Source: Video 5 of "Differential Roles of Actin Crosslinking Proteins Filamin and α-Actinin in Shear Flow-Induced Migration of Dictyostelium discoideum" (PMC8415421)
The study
The authors expose single-celled, growth-stage Dictyostelium discoideum amoebae to shear flow and test what two actin crosslinking proteins, filamin (ddFLN) and α-actinin, do in the cells' response and migration.

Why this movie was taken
It records cells moving with no flow or other stimulation, as a check on the basal behaviour of the strains used in the flow tests. Two panels: left, wild-type cells with empty vector (label "vector"); right, wild-type cells with added mCherry-tagged filamin on top of their own (label "ddFLN"). Both also carry RBD-GFP, a sensor of active Ras, but imaging is brightfield, so no fluorescence is shown. 200X magnification, one frame every 10 s for 5 min; clock at top right in min:s. No scale bar. The file number points to the wild-type movie; a similar movie of filamin-null cells, described with the same two constructs, exists, and the labels do not state the background strain.

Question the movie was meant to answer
How do cells with and without extra filamin move when nothing stimulates them, and do the two panels differ in speed or path?

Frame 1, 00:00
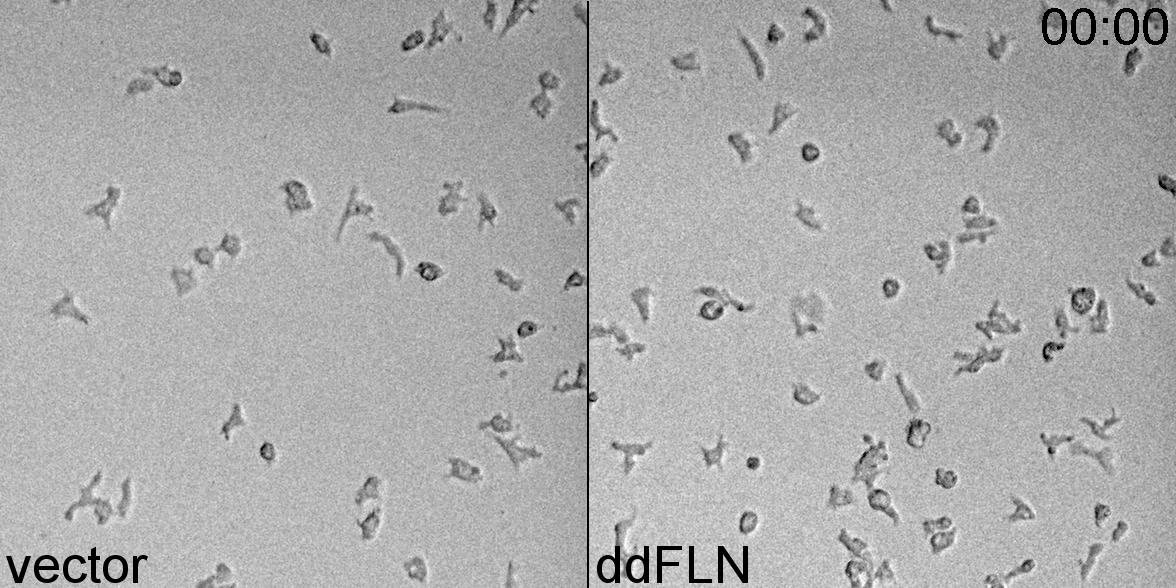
These growth-stage Dictyostelium amoebae crawl without needing an external cue. In other work, patches of active Ras arise spontaneously at the cortex, and the strongest promotes branched actin assembly through Arp2/3, pushing out a pseudopod, while myosin II contracts the rear and sides (PMC7465517). Because growth-stage cells are only weakly polarised, new pseudopods tend to compete and the path wanders. Filamin, a dimeric rod that links actin filaments into an elastic network, stiffens the cortex and could also scaffold signalling. The experiment asks whether adding filamin on top of the wild-type cells' own alters basal crawling.

The cells already look active in both panels: many are caught with two or more protrusions pointing different ways, others are stretched into a single long axis, and neighbours share no common orientation, as expected without flow or a gradient. A few compact, dark, rounded cells are probably less spread or loosely attached; some could be preparing to divide. The same range of shapes appears with and without extra filamin, so no gross shape defect is evident. The ddFLN field is more crowded, roughly 60 cells or cell groups against 40, so contacts could affect paths there. One frame cannot show speed, and brightfield reveals neither filamin level nor Ras activity.

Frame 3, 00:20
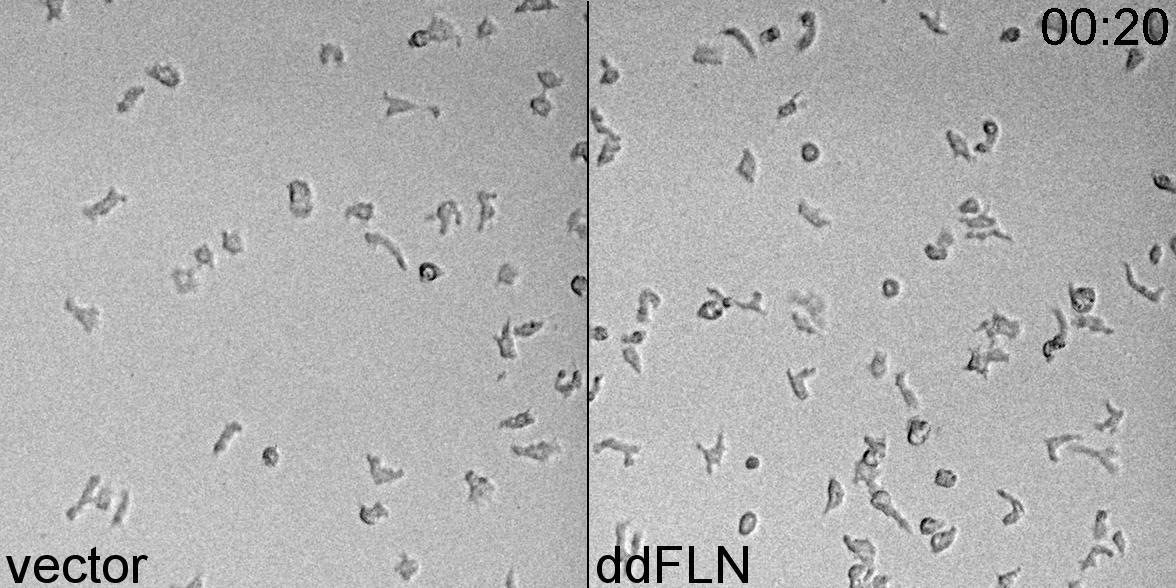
Cells in both panels are remodelling their pseudopods within 10 to 20 s, and most have moved no more than about a body length. In the vector panel, a three-pronged cell and a forked one each resolve into a single long axis. Some protrusions are therefore lost while others persist, probably as local Ras and Arp2/3 activity fades at the losing sites and cortical contraction draws them in. A nearby vector cell pulls in its long tail, leaving a compact body, which is consistent with myosin II contraction and rear detachment. One touching pair has also separated.

The ddFLN cells remain similarly dynamic: several compact cells become elongated or bent, so extra filamin has not frozen the cortex. Several round cells there barely move, however. One dark, compact vector cell spreads within 10 s, supporting weak spreading rather than division in that case. Twenty seconds is too short to compare speed or persistence.

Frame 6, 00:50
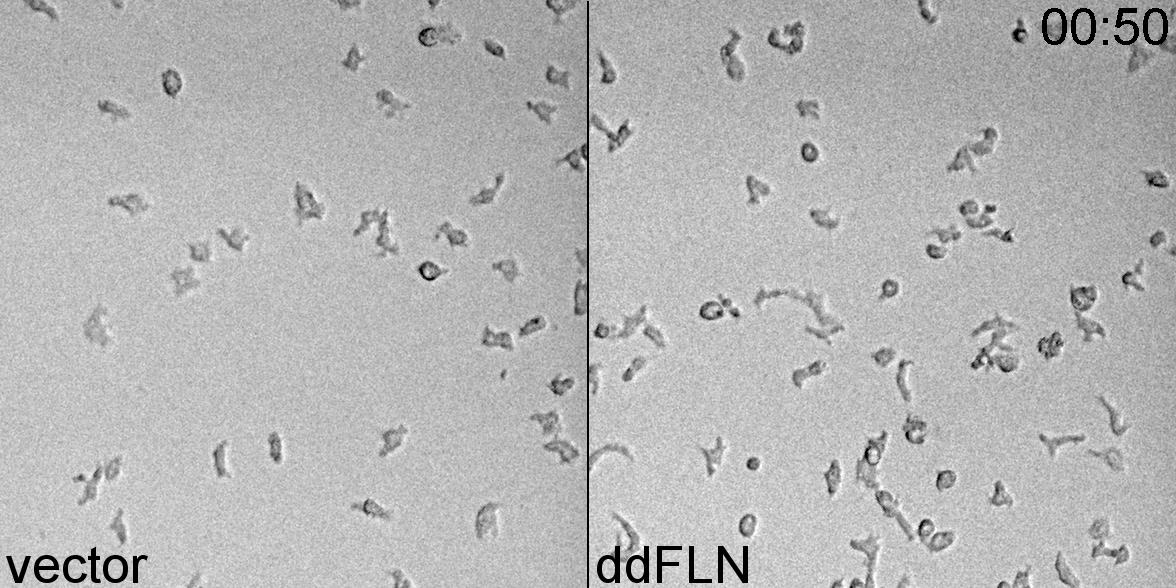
The amoebae are turning pseudopod activity into movement unevenly: some travel about a body length in 30 s, while others reshape almost in place. In the vector panel, one angular cell curls, drops competing corners and moves off as a compact body. Another spreads a ragged edge, then narrows its protrusions and advances. A long-tailed cell and a slender one both shorten, consistent with myosin II drawing in the rear after adhesions release; the slender cell then meets a neighbour.

A vector cell curved into an open C closes toward a ring, then compacts. That might be a macropinocytic cup, which Ras and actin also build in growth-stage cells, but curling pseudopods could look the same.

With extra filamin, cells still retract, bend and advance. One loses a side branch and becomes a smooth arc, and two stretched cells link end to end. Several round ddFLN cells remain in place, but so does a dark vector cell, so immobility is not specific to filamin. Neither panel shows a shared direction.

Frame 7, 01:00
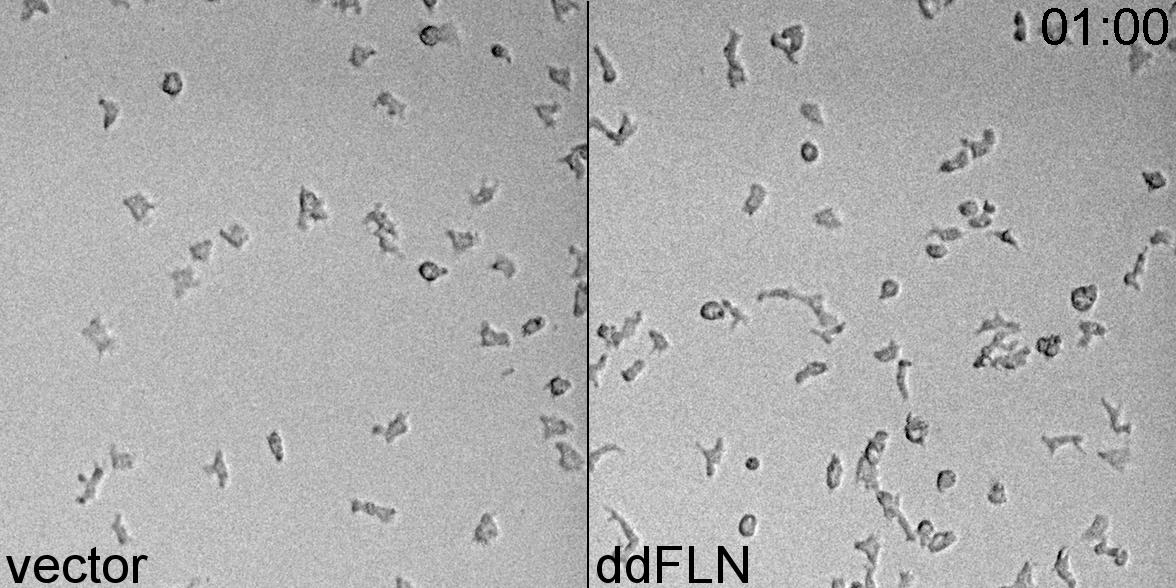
The amoebae spend these 10 s mostly changing shape, with centroids shifting by only a fraction of a body length, so pseudopod turnover is again outpacing net travel. In the vector panel, a compact cell with thin ends stretches into a dumbbell, broad at both ends, as if two fronts were competing. A slender neighbour sprouts side branches, and another cell pushes out a small knob on a narrow neck, possibly a bleb but perhaps a pseudopod. An arched cell fills its hollow, and several others flatten into broad polygons, probably as new actin-rich lobes spread between existing protrusions.

With extra filamin, a three-pronged cell and a ragged one become compact, while a forked cell extends toward a neighbour. These opposite changes suggest that cells overexpressing filamin can still both extend and retract. Several round ddFLN cells remain parked, and the end-to-end pair stays linked. More spreading in one panel over one interval does not establish a filamin effect.

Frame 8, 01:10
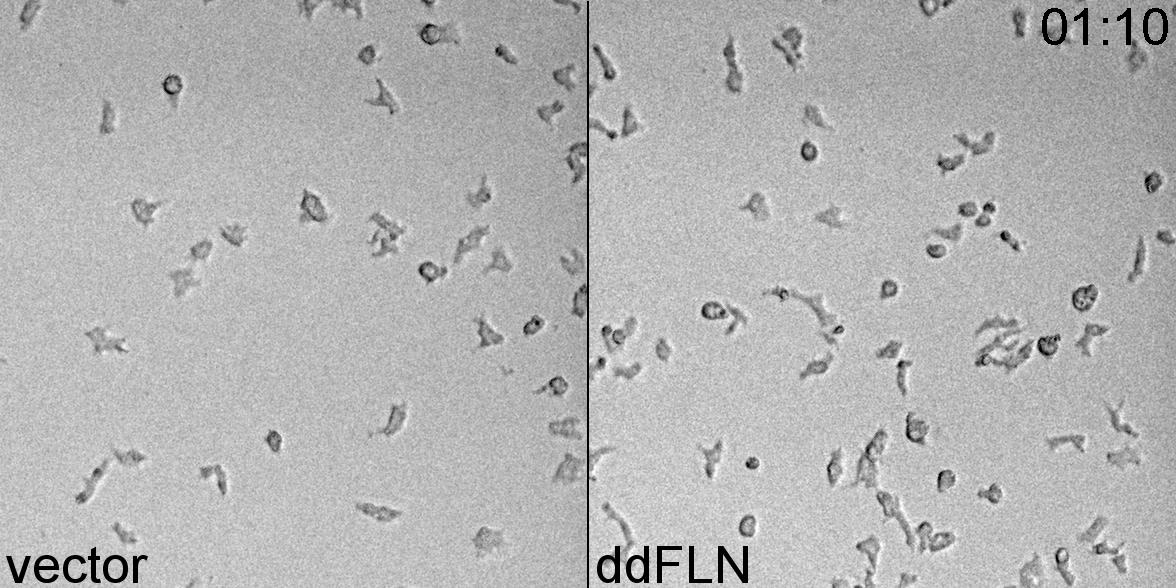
The amoebae are now mainly resolving competing protrusions, with withdrawal prominent in both panels. In the vector panel, the knob on a narrow neck shrinks to a thin strand while its cell body lengthens and shifts away. That makes it look more like a trailing lobe being drawn in than a bleb or new front, probably through myosin II contraction while a last adhesion holds the tip. The dumbbell cell loses its waist and becomes a tapered spindle, so neither end has clearly won. A branched slender neighbour bends into a hook, while a broad polygonal cell elongates. Two rounded vector cells now show thin processes, so a round body need not mean an inactive periphery.

With extra filamin, the slender member of the end-to-end pair shortens sharply to a dark tip, showing that these cells can also retract quickly. Another cell spreads into a triangle, and a round one puts out a side process, yet several round cells stay parked. The typical ddFLN cell shifts a little less than the typical vector cell, about 0.11 against 0.16 of a cell length in these 10 s; parked cells contribute to that, and one interval cannot settle it.

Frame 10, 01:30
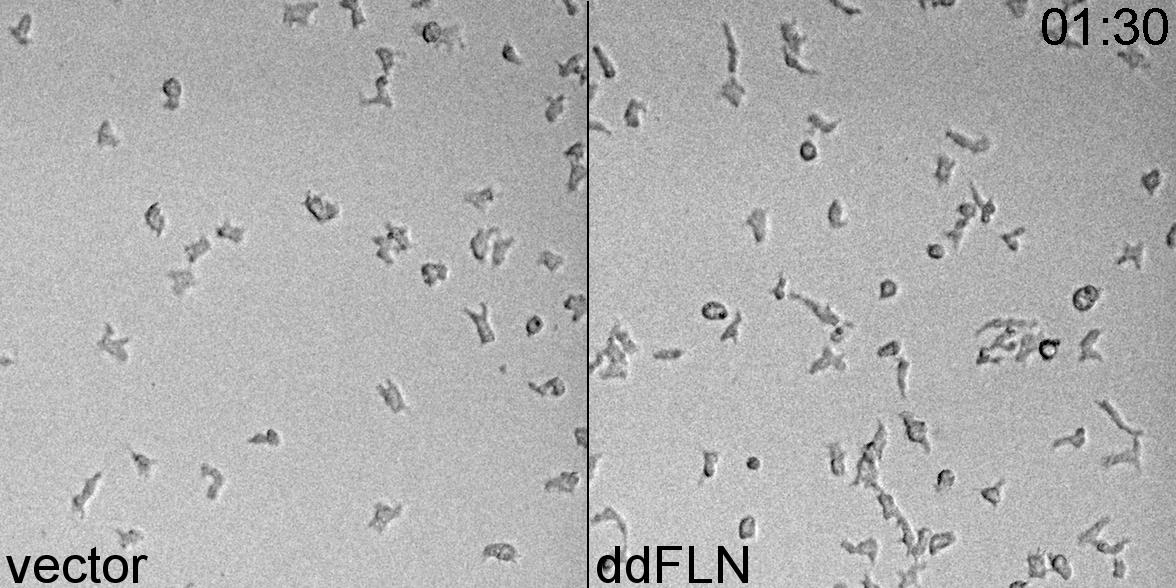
The amoebae are splitting and discarding fronts again, and some compact cells are re-spreading. In the vector panel, an angular cell stretches and steadily opens one end into a Y over 20 s, as expected if one pseudopod divides into two that have yet to compete. The cell with the thin trailing strand has absorbed it, broadens, then elongates again with a forked end, which supports the rear-retraction reading. The tapered spindle shortens into a many-cornered body, so its long axis did not commit it to a direction. Two dark rounded vector cells push out broad lobes, one ending bent and elongated, consistent with renewed actin-driven spreading.

With extra filamin, several cells in a rounded cluster similarly elongate and send out processes, while a slender cell draws in to a compact star and two neighbours make contact. Extra filamin therefore permits both spreading and shortening here. Several isolated round ddFLN cells still stay put, and crowding there complicates any comparison of paths.

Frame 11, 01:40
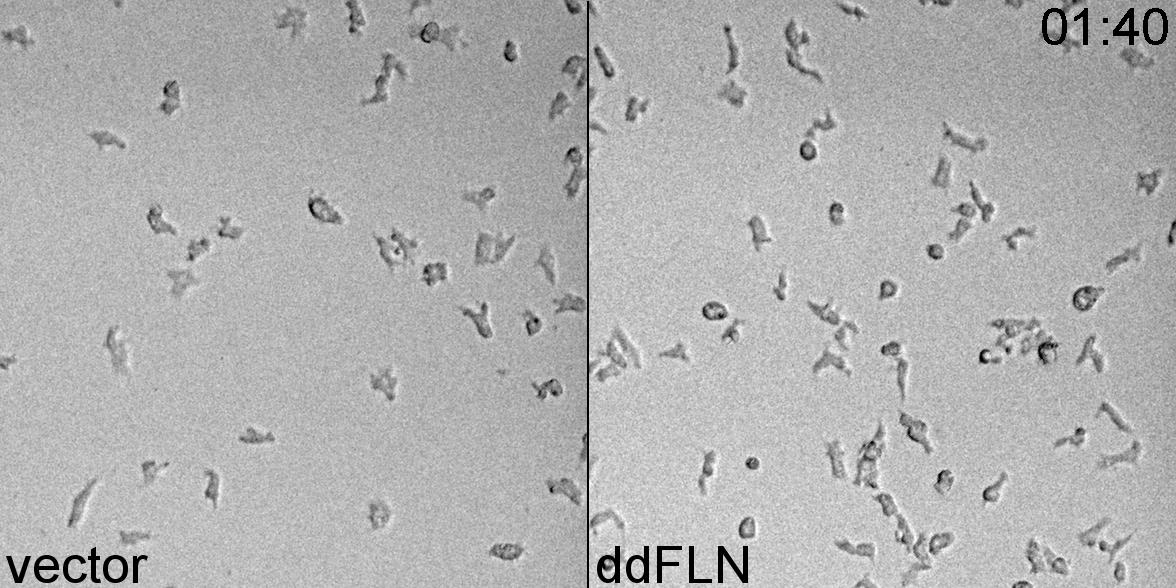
The amoebae continue to trade side protrusions for a single axis and back again, so a cell's long axis lasts only tens of seconds. That describes shape, and need not mean that its direction of travel is lost as quickly. In the vector panel, the Y-shaped cell shortens and its fork becomes lopsided, as if one pseudopod were losing support. A hooked cell straightens, and a branched one narrows into an elongated body, but a previously long cell collapses into a ragged star.

With extra filamin, one long cell draws in its thin tail while its body stays near its neighbour, so most of this change is rear retraction, probably by myosin II, rather than forward travel. A star-shaped cell becomes elongated while a compact one sprouts corners. In the crowded cluster, stretched cells become more compact and a dark, rounded profile appears at one edge, probably a cell pulling up from the surface. Isolated round cells remain parked, although one has a pointed edge. Extra filamin still permits rapid remodelling, but travel is somewhat shorter there: a typical shift of about 0.11 of a cell length in 10 s, against 0.15 in the vector panel.

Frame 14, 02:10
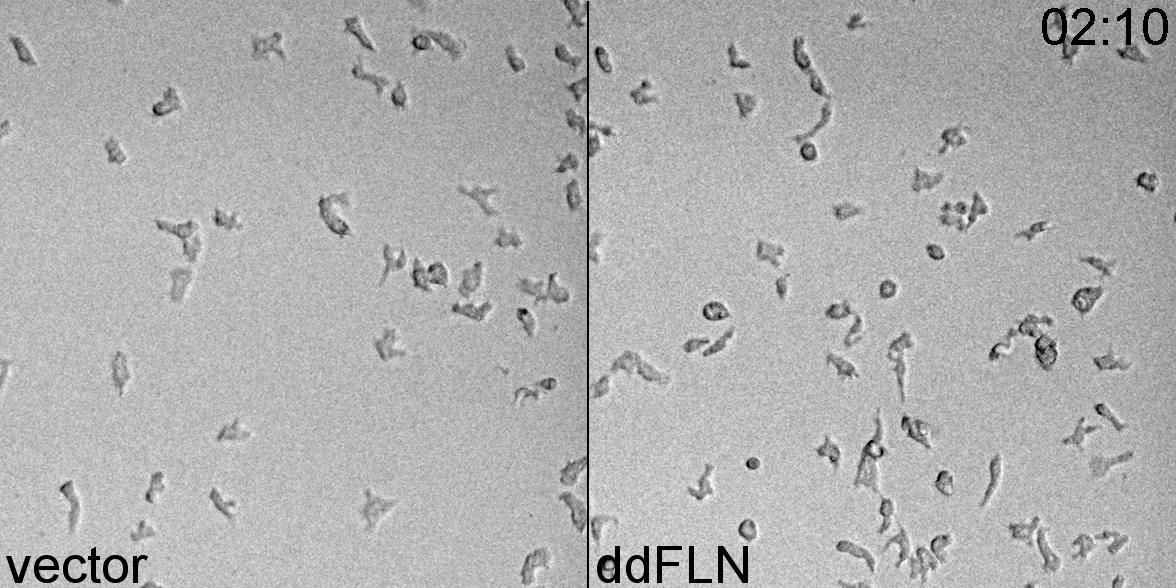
Crawling that is hard to see from one frame to the next adds up over these 30 s. In the vector panel, the typical cell shifts by not quite half a cell length and several by roughly a body length, in different directions, as expected when a self-generated front briefly dominates. One cell stretches toward its neighbour and joins it, while a ragged body with a central gap resolves into a tailed cell and a lobe pressed against a compact cell, so it was probably two touching cells. A dark elongated body, with nearly twice the usual cell area, bends into a C as a pale lobe grows from one end. It could be one large cell turning, perhaps one about to divide, two cells pressed together, or a macropinocytic cup.

With extra filamin, one round cell sends out thin processes and then flattens, so rounding can be reversible there too. A three-pronged cell moves to lie beside its neighbour, and others form an end-to-end chain reaching a round cell, probably by collision. The typical ddFLN cell covers less ground, about 0.3 of a cell length, and about half a dozen round cells remain parked, more than in the vector panel. Any basal difference may therefore lie partly in how many cells spread and crawl, but filamin level, crowding or attachment could explain it.

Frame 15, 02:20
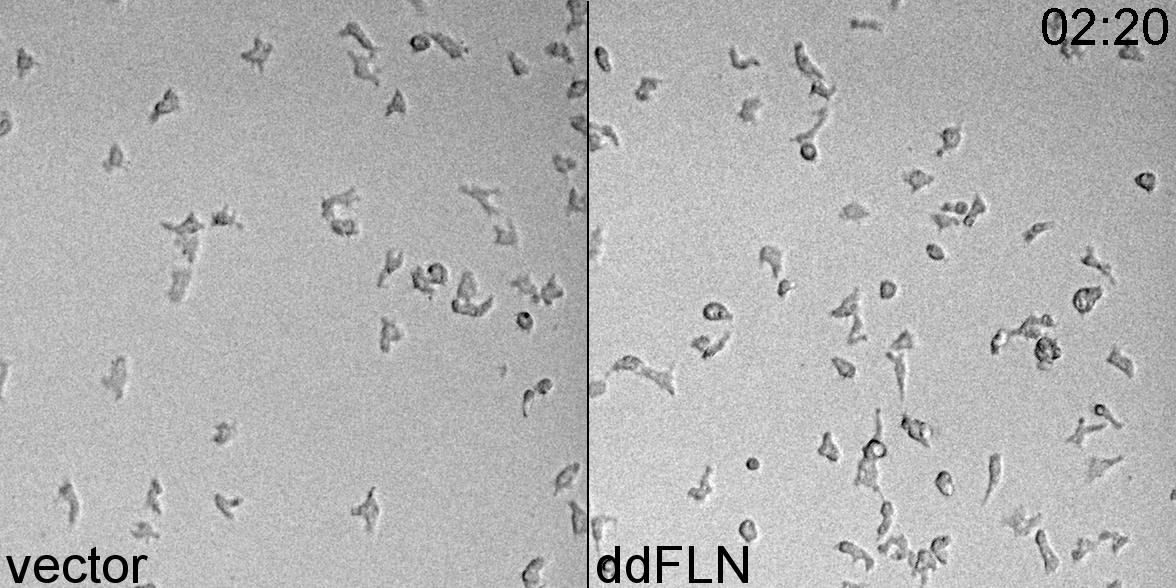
The amoebae reshape visibly in these 10 s while crawling on at an unchanged pace, and the same shape changes appear with and without extra filamin. In the vector panel, the large body that had curled into a C comes apart into a pale, elongated cell and a dark, compact one, each about the usual cell size. That rules against a closing macropinocytic cup. It fits two cells that had been pressed together; one oversized cell finishing division is also possible, but no symmetrical cleavage furrow was seen. A tapered vector cell rounds into a dark, compact body within 10 s, probably by cortical contraction and reduced spreading, so rapid rounding is not specific to added filamin.

With extra filamin, a compact cell spreads into a broad, pointed lobe beside its slender neighbour, while a four-cornered cell rounds one side and keeps a single tail, as if its competing corners had been withdrawn. A ragged cell also draws in to a rounder body with a small knob. A long cell with a broad head now looks more like two touching cells. Several round ddFLN cells still stay parked, keeping the difference in crawling fraction possible but unproven.

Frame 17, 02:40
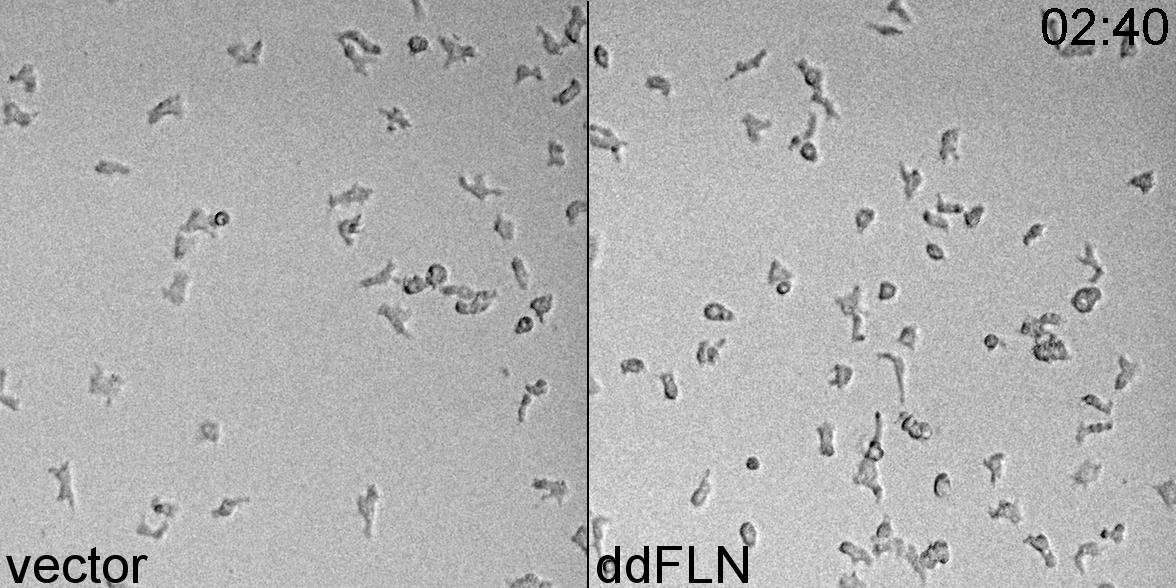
The amoebae are letting go of one another and drawing themselves in, so contacts here look like brief collisions rather than stable adhesions. In the vector panel, the two cells from the hollow C move further apart, one elongated and one compact with a new thin process, so each now protrudes on its own. A slender vector cell also shortens away from the neighbour it had reached.

With extra filamin, an end-to-end pair parts within 10 s and both members then compact, consistent with myosin II contraction once the link releases. The long cell with a broad head likewise resolves into a compact body and a hooked slender cell.

Small cells round into dark bodies in both panels, one ddFLN cell while touching a neighbour that spreads into a triangle. A dark ddFLN cell that has crept slowly, alternating between star-shaped and rounded, turns from round to angular again within 10 s, so a compact outline is not a fixed state. Vector cells travel further here, typically 0.38 of a cell length in 20 s against 0.20 with extra filamin, though parked cells and crowding both lower the ddFLN figure.

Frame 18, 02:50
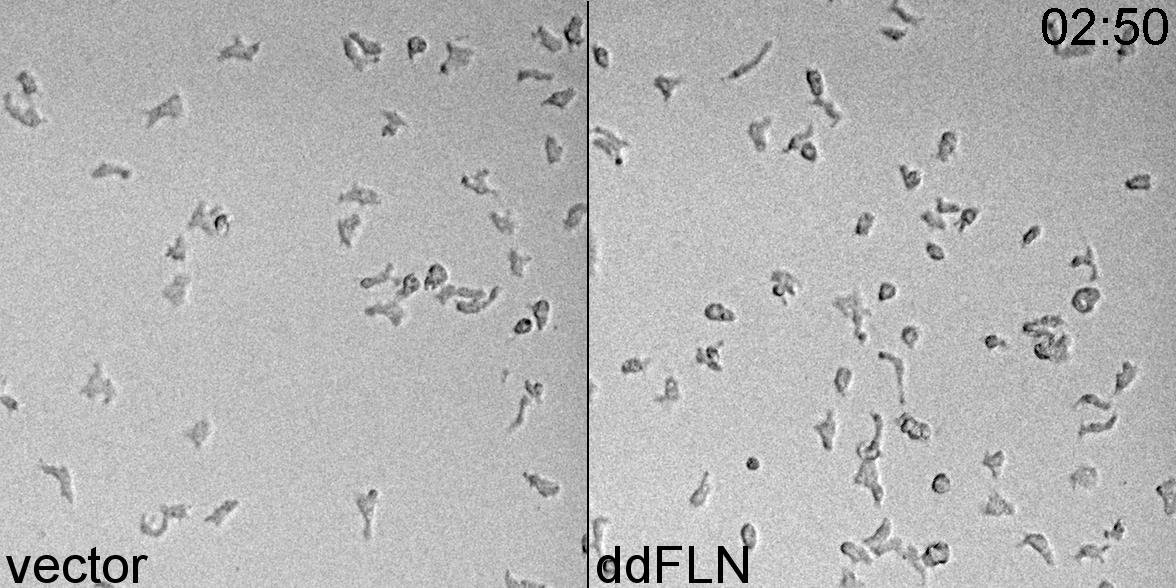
The amoebae are re-spreading after the last round of compaction, so rounding can be a pause of only 10 to 20 s, although one rounded vector cell near a neighbour has stayed compact for 30 s and parked cells stay round much longer. In the vector panel, a compact cell with a hollow centre flattens into a pale, pointed body and shifts slightly, probably as actin-driven lobes regain contact with the surface. The dark ring-shaped cell opens into a crescent against its spread neighbour; renewed spreading, overlap or a changing macropinocytic cup could each explain this. Below that pair, a cell draws away into a spiky, compact body, another brief contact ending. Elsewhere a vector cell pulls in its thin process and becomes a spindle.

With extra filamin, the dark cell that had rounded beside a triangular neighbour opens from a ring into a small dark crescent, and a thin process appears beneath it, while the neighbour turns ragged. This is probably renewed protrusion from the rounded cell. Another compact cell grows three points, and a dark round one puts out a small process. Several round ddFLN cells remain parked, and neither panel gains a clear common direction.

